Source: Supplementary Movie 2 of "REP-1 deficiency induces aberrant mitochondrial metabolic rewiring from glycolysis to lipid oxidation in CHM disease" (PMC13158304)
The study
The authors silence REP-1 (Rab escort protein-1, encoded by CHM, the gene mutated in the retinal disease choroideremia) in ARPE-19 cells, a human retinal pigment epithelium line, using a lentiviral shRNA. They study glucose transporters, metabolism and mitochondria in these cells, and also use medaka fish.

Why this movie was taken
It is the REP-1-silenced (shREP1) member of a set of live recordings of the glucose transporter GLUT4; Movie 1 shows wild-type cells with insulin and Movie 3 shows shREP1 cells with leptin. Cells were transfected with GLUT4-GFP (green: the tagged transporter, in vesicles or at the plasma membrane). Single panel, one colour, showing part of a cell. Insulin was used at 1 µM in the study. The related figure shows a time point without insulin (T0) and then 30 s to 4.5 min of insulin; whether the movie covers exactly this span is not stated. No clock or scale bar is visible in the frames supplied; frame interval and scale are unknown. About 82 of the 184 frames are distinct.

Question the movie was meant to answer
How is GLUT4-GFP distributed, and how does it move, in a REP-1-silenced cell exposed to insulin?

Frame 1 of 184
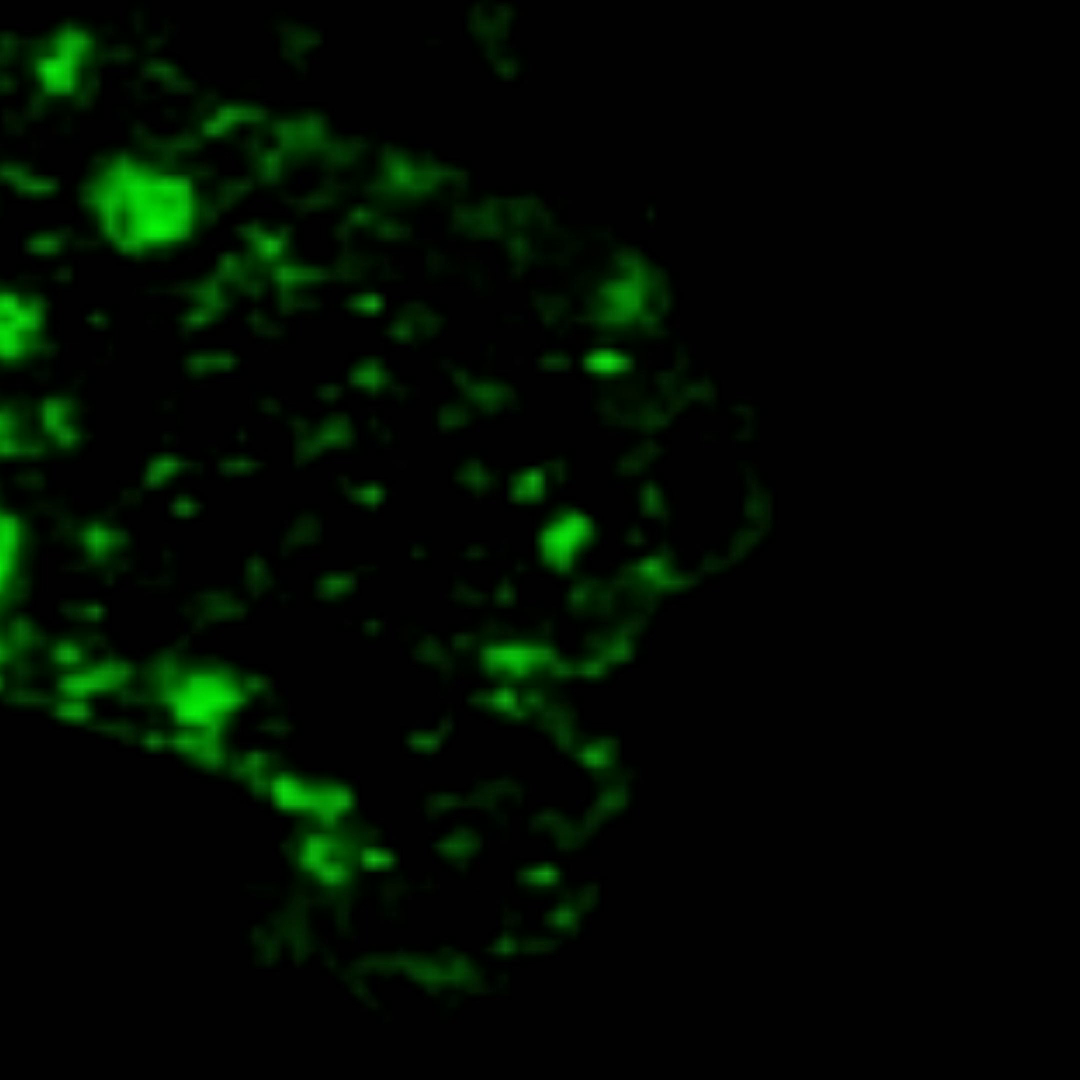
This REP-1-silenced pigment epithelial cell holds most of its visible GLUT4-GFP in internal compartments, with only a little outlining the cell margin. In muscle and fat cells, GLUT4 cycles between endosomes, the trans-Golgi region and small storage vesicles. Insulin, acting through PI3K and Akt, inhibits the Rab-GAP AS160, so Rabs such as Rab10 or Rab8A become active and the vesicles dock and fuse at the plasma membrane. These Rabs need lipid tails to sit on membranes, and REP-1 presents them to the prenylating enzyme. REP-2 partly compensates, so losing REP-1 may slow particular transport steps rather than stop traffic. The movie tests whether insulin can still mobilise GLUT4 here.

For now, small transporter-bearing puncta, probably vesicles and endosomes, are scattered through the cytoplasm. A few much larger, brighter bodies, some near the cell edge, are probably vesicle clusters or enlarged endosomes or lysosomes; overexpression could contribute to them. Faint, broken GLUT4 arcs trace rounded lobes of the margin, which could be transporter in the plasma membrane or vesicles lying just beneath it. One frame cannot show movement, or whether insulin has already arrived, so this is a starting distribution and not yet evidence of a REP-1 defect.

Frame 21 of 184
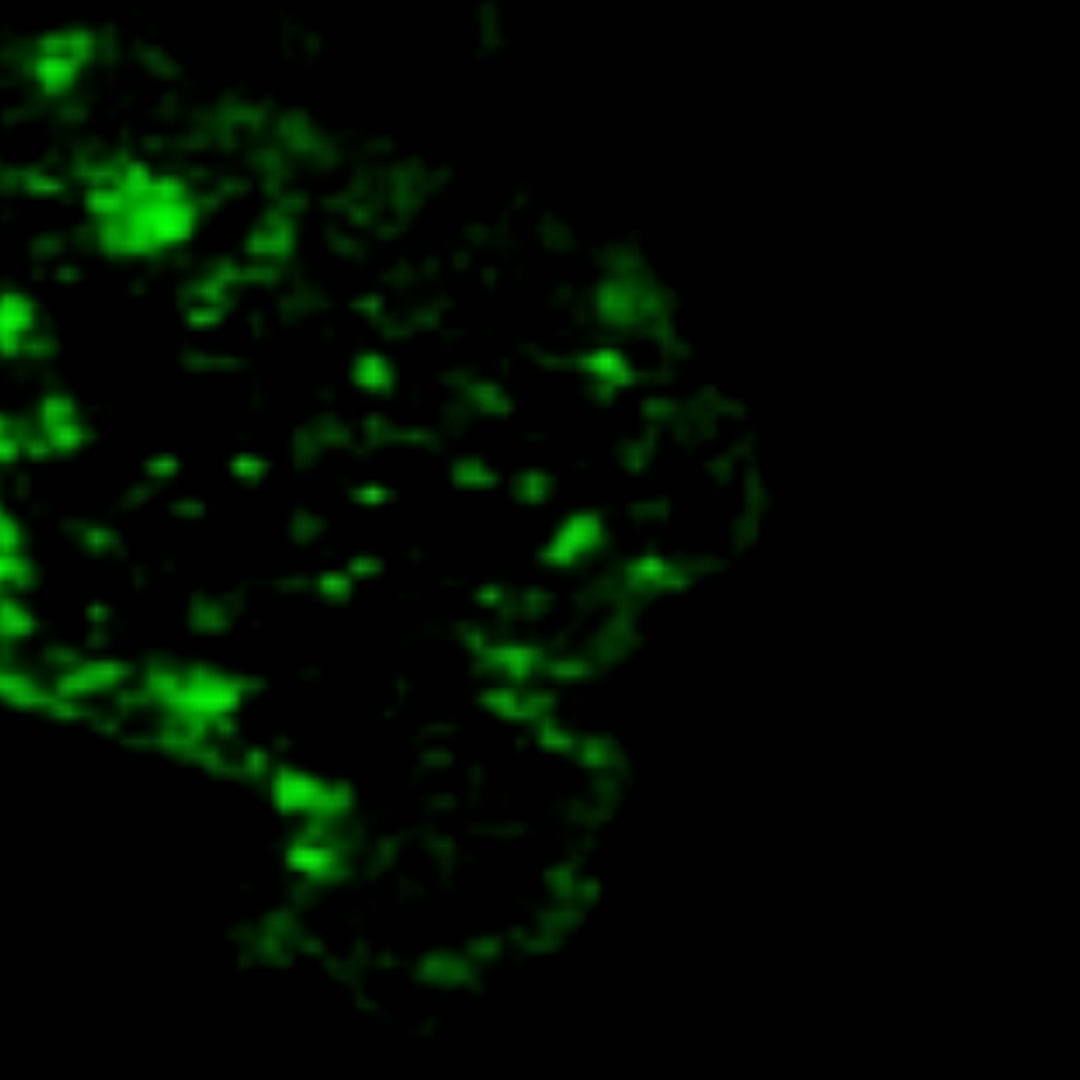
GLUT4 stays mostly in internal compartments, which keep rearranging without a sustained shift to the cell surface. The largest GLUT4-bearing bodies hold their places while their outlines change slightly, as expected of bulky endosomes or vesicle clusters that are tethered or crowded and exchange small carriers with their surroundings. Smaller puncta are less stable: one inside the lower lobe, near its edge, persists at first and then is lost, while some in the central cytoplasm brighten. Motor-driven transport along microtubules, fusion with another compartment or drift out of focus could each explain this, and the sampling is too coarse to follow individual vesicles.

GLUT4 along the lower lobe's margin briefly forms a more continuous arc, then breaks into patches again, so it is not building up there. REP-1 silencing has therefore not frozen these membranes. Whether it blunts insulin-driven delivery remains open, because the moment of insulin addition is unknown.

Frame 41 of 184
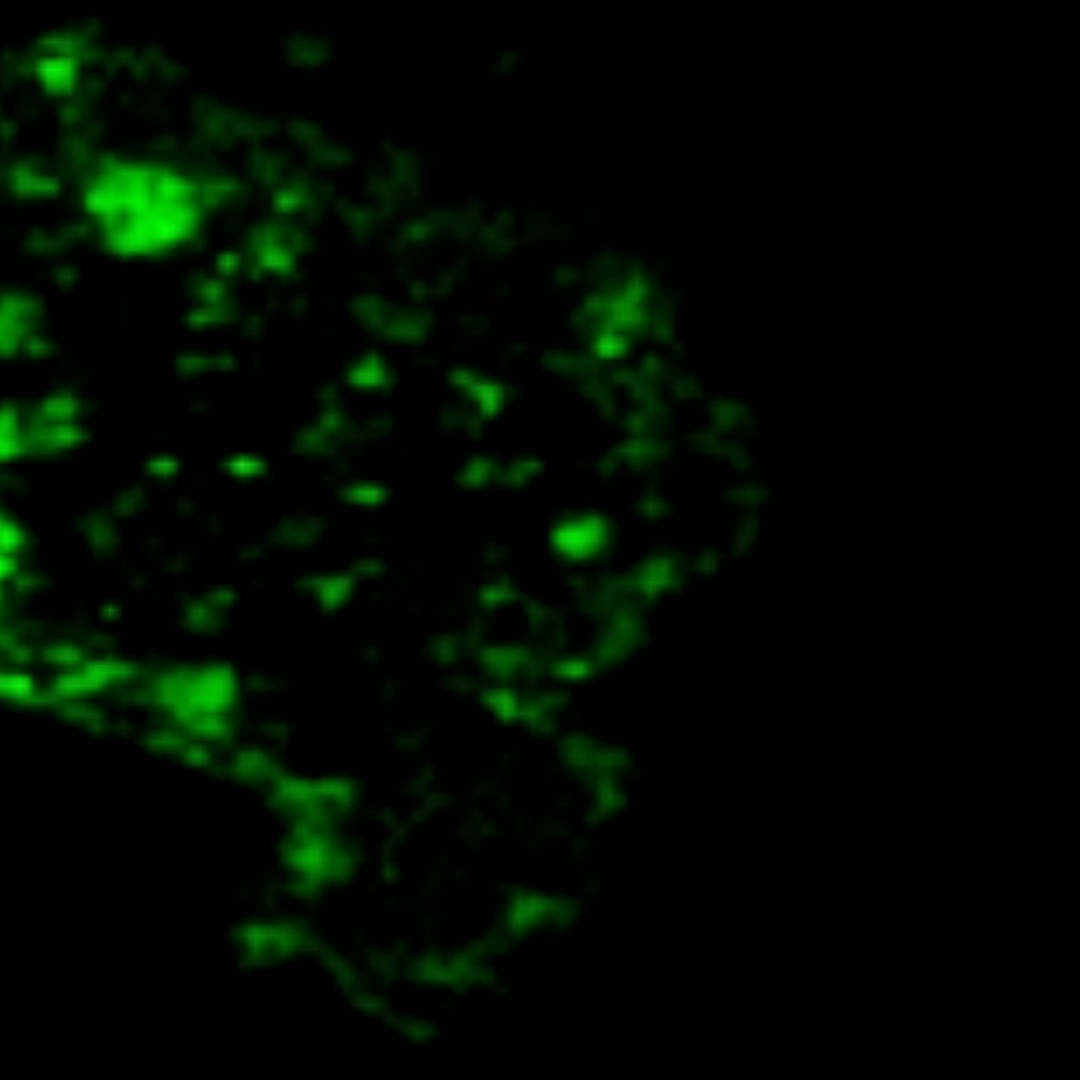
Much of the internal GLUT4 pool appears held in place, while its membranes keep changing shape and surface labelling shows no net gain overall. Several central puncta stay close to their earlier positions, which argues against wholesale movement toward the margin and suggests docked or confined endosomes, perhaps held by actin or opposing microtubule motors. The largest body also stays put. Beside it, a loose string of GLUT4 membrane draws into a slender chain, then resolves into separate puncta, consistent with tubule fission or with neighbouring vesicles shifting. Near the outer lobe, an elongated compartment bends and then becomes compact and round, probably by membrane remodelling or rotation.

GLUT4 traces the outer lobe more continuously for a time, then fades back to patches. The lower lobe's rim is also redistributed, with brighter segments and gaps, and at the lobe's near corner diffuse label gathers into a compact bright patch. Vesicles clustering at the edge, edge movement or focus change could explain these. With insulin timing and a wild-type comparison missing, limited delivery cannot yet be attributed to REP-1 loss.

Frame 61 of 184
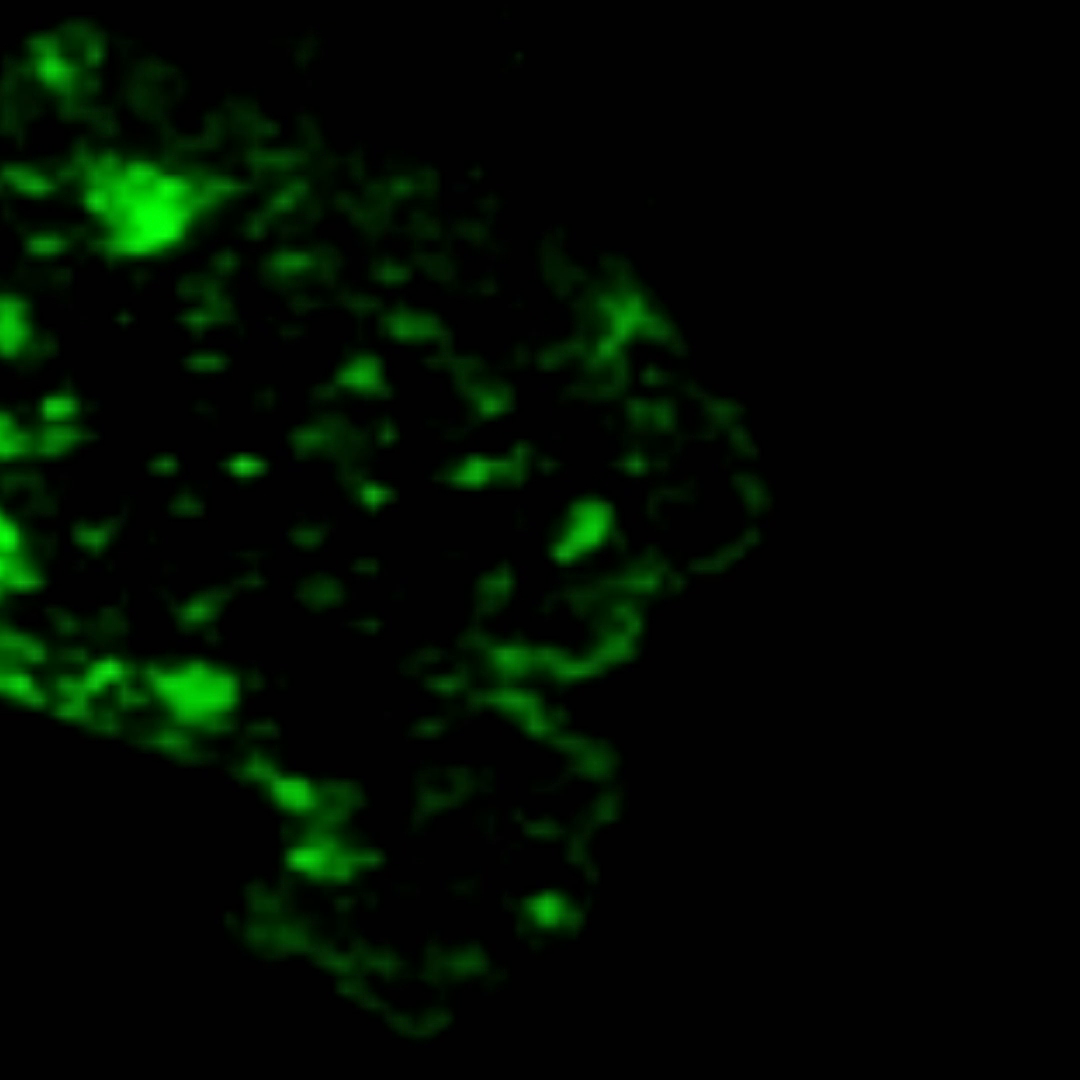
GLUT4 keeps redistributing locally among compartments near the margin, while the deeper pool remains largely confined. At the neck of the lower lobe, a cluster that had looked broad and blurred resolves again into the two adjacent bodies already present there at the start, so temporary overlap or a focus change is likelier than endosome fission. Across that lobe, an elongated patch condenses into a compact body and stays there, while the patch at the near corner becomes faint and diffuse. This looks like local exchange, not net delivery.

Several central puncta barely move, extending the evidence for tethering. One nearby becomes dim and diffuse instead of travelling outward, so focal drift or dispersal of its membrane is more likely than transport to the edge.

Between the two lobes, scattered GLUT4 patches line up into more continuous bands, and the outer rim again shows thin arcs. These could be plasma membrane, folded cell edge or submembrane tubules. Some surface access therefore remains possible, but the large internal bodies show no clear depletion, so insulin-driven translocation is not evident.

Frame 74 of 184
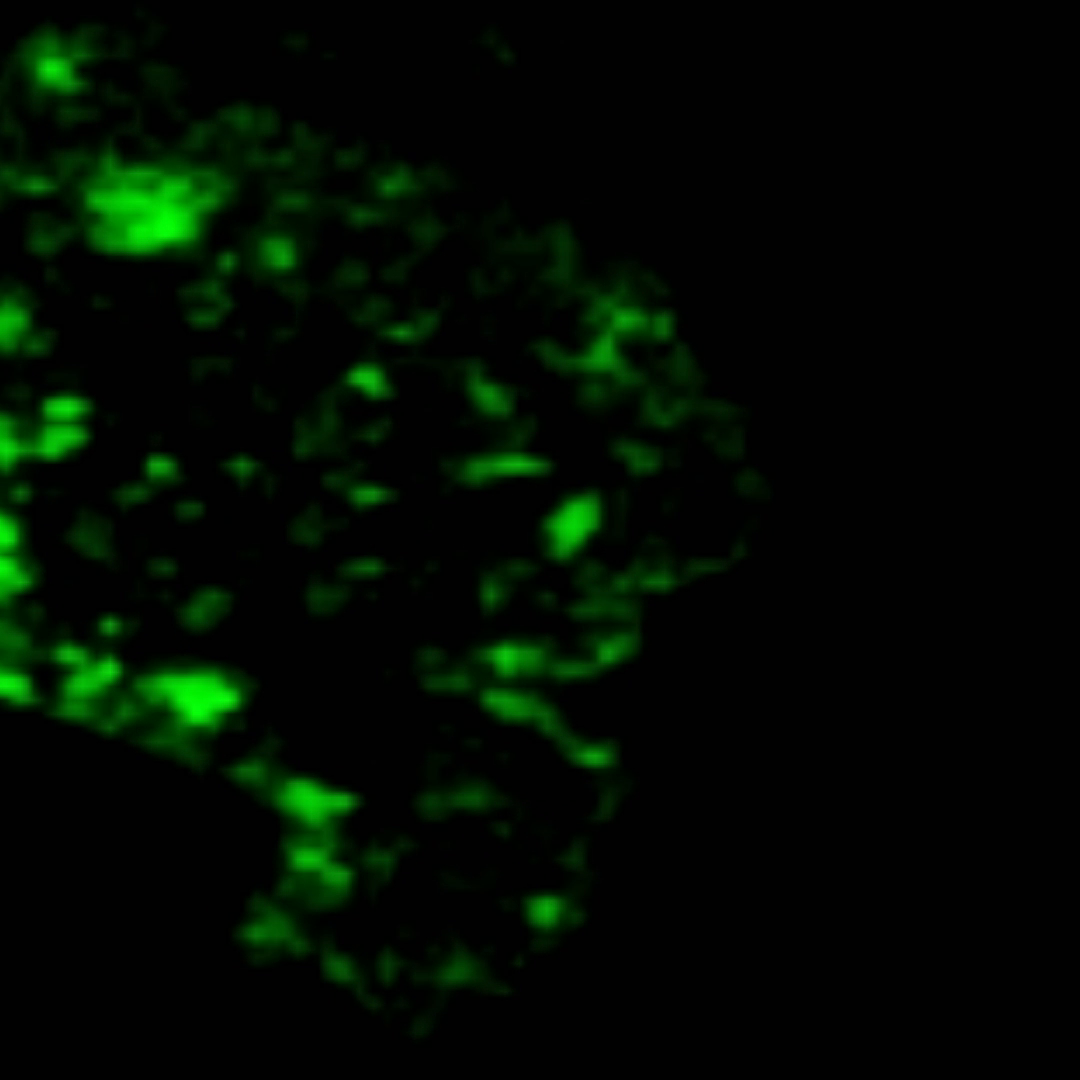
GLUT4 thins along the outer lobe while its large internal compartments brighten, the opposite of what a surface shift would produce at that site. The thin arc around the outer lobe dims and breaks up, but the lower lobe's rim keeps about the same amount of label and its near corner recovers a denser patch, so the loss is local. Brightly labelled internal bodies together gain nearly a fifth, including the one along the lower edge of the cell and the large one near the outer lobe. Endocytic retrieval would fit, but so would vesicles joining from planes above or below, or a slight focus change, and no transfer from the rim can be traced.

Inside, individual compartments remodel without leaving their neighbourhoods. One near the outer lobe stretches from an irregular patch into a slim rod, suggesting an endosomal tubule pulled along a microtubule, and the upper body at the lobe neck extends a short projection. The body near the lower lobe's rim spreads, then becomes compact again. Motors and membrane remodelling therefore probably still act here, but without a wild-type comparison, poor surface retention cannot be assigned to REP-1 loss.

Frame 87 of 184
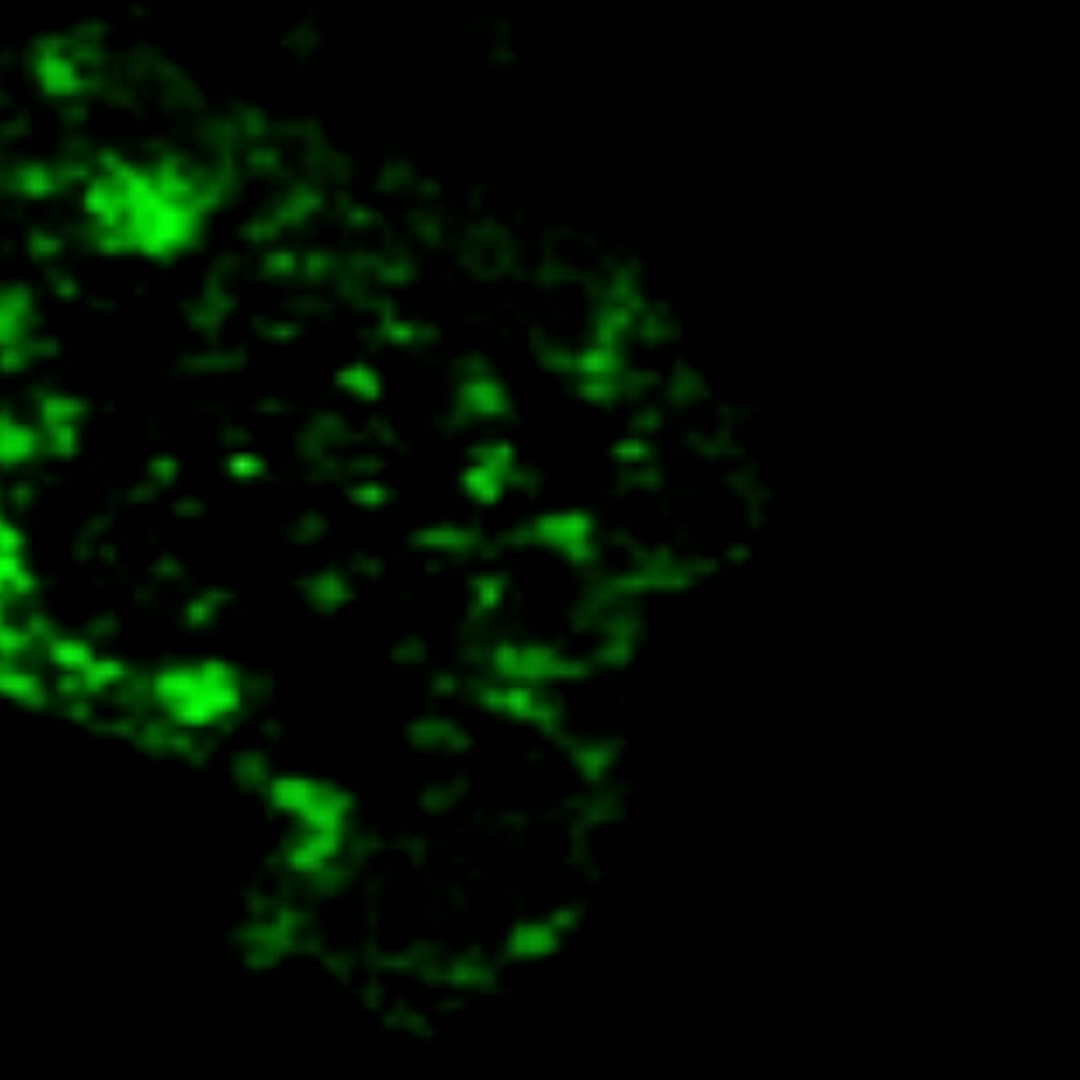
The GLUT4 compartments near the outer lobe are being reshaped again, while the edge gains label mainly along the lower lobe. The slim rod that looked like a pulled tubule thickens into two joined beads, then shortens into an irregular, more upright clump. Its neighbour changes from an oval to a lobed body and then gains a tapering extension toward a newly visible elongated patch. Tubule retraction, or tethering and exchange between adjacent endosomes, would fit, as would rotation through the focal plane.

At the lower lobe's neck, the two bodies now form one continuous structure; they may be linked by membrane, joined for now, or only overlapping. Two central puncta stay in place while a third brightens without travelling, consistent with confinement plus fusion or a focus change.

The compact body near the lower lobe's rim stretches along the margin, and label on that rim rises by about a third within the interval. An endosome flattening against the membrane, or vesicles docking beside it, would do this, though fusion is not shown. On the outer lobe GLUT4 stays thin, first a faint outline and then brighter patches. The gain is therefore local, and its dependence on insulin or REP-1 is unresolved.

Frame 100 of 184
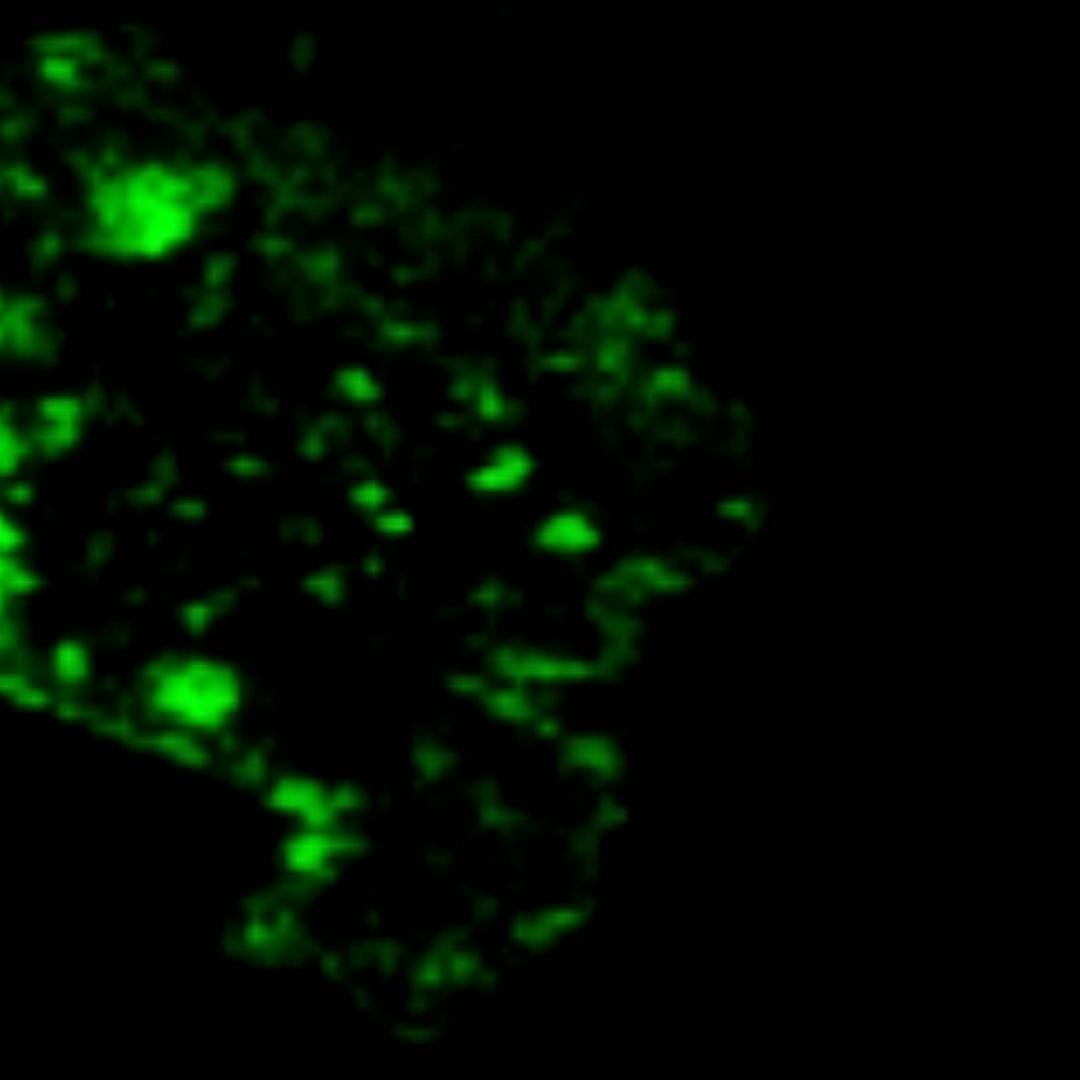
GLUT4 compartments near the outer lobe separate and compact, while the surface again gains only a transient outline. The large body there loses its tapering extension and rounds up, and its neighbour folds from an upright clump into a hook, then a short oblique body. This is consistent with a retracted or severed endosomal tubule, though rotation would look similar.

The elongated patch beyond that extension first shortens in place, then disappears as a bright punctum appears farther inward, beside one that stays put. It may have been carried inward along a microtubule, but the step is too large to prove identity; brightening of a separate vesicle is equally possible.

At the outer lobe, GLUT4 briefly forms a thin arc that fragments, leaving a patch at the tip. The band in the cleft between lobes stays more continuous, suggesting a folded margin or submembrane tubule. The neck structure narrows at its waist again, favouring linked compartments over completed fission. The main stores remain undepleted, so sustained insulin-driven export is still not evident.

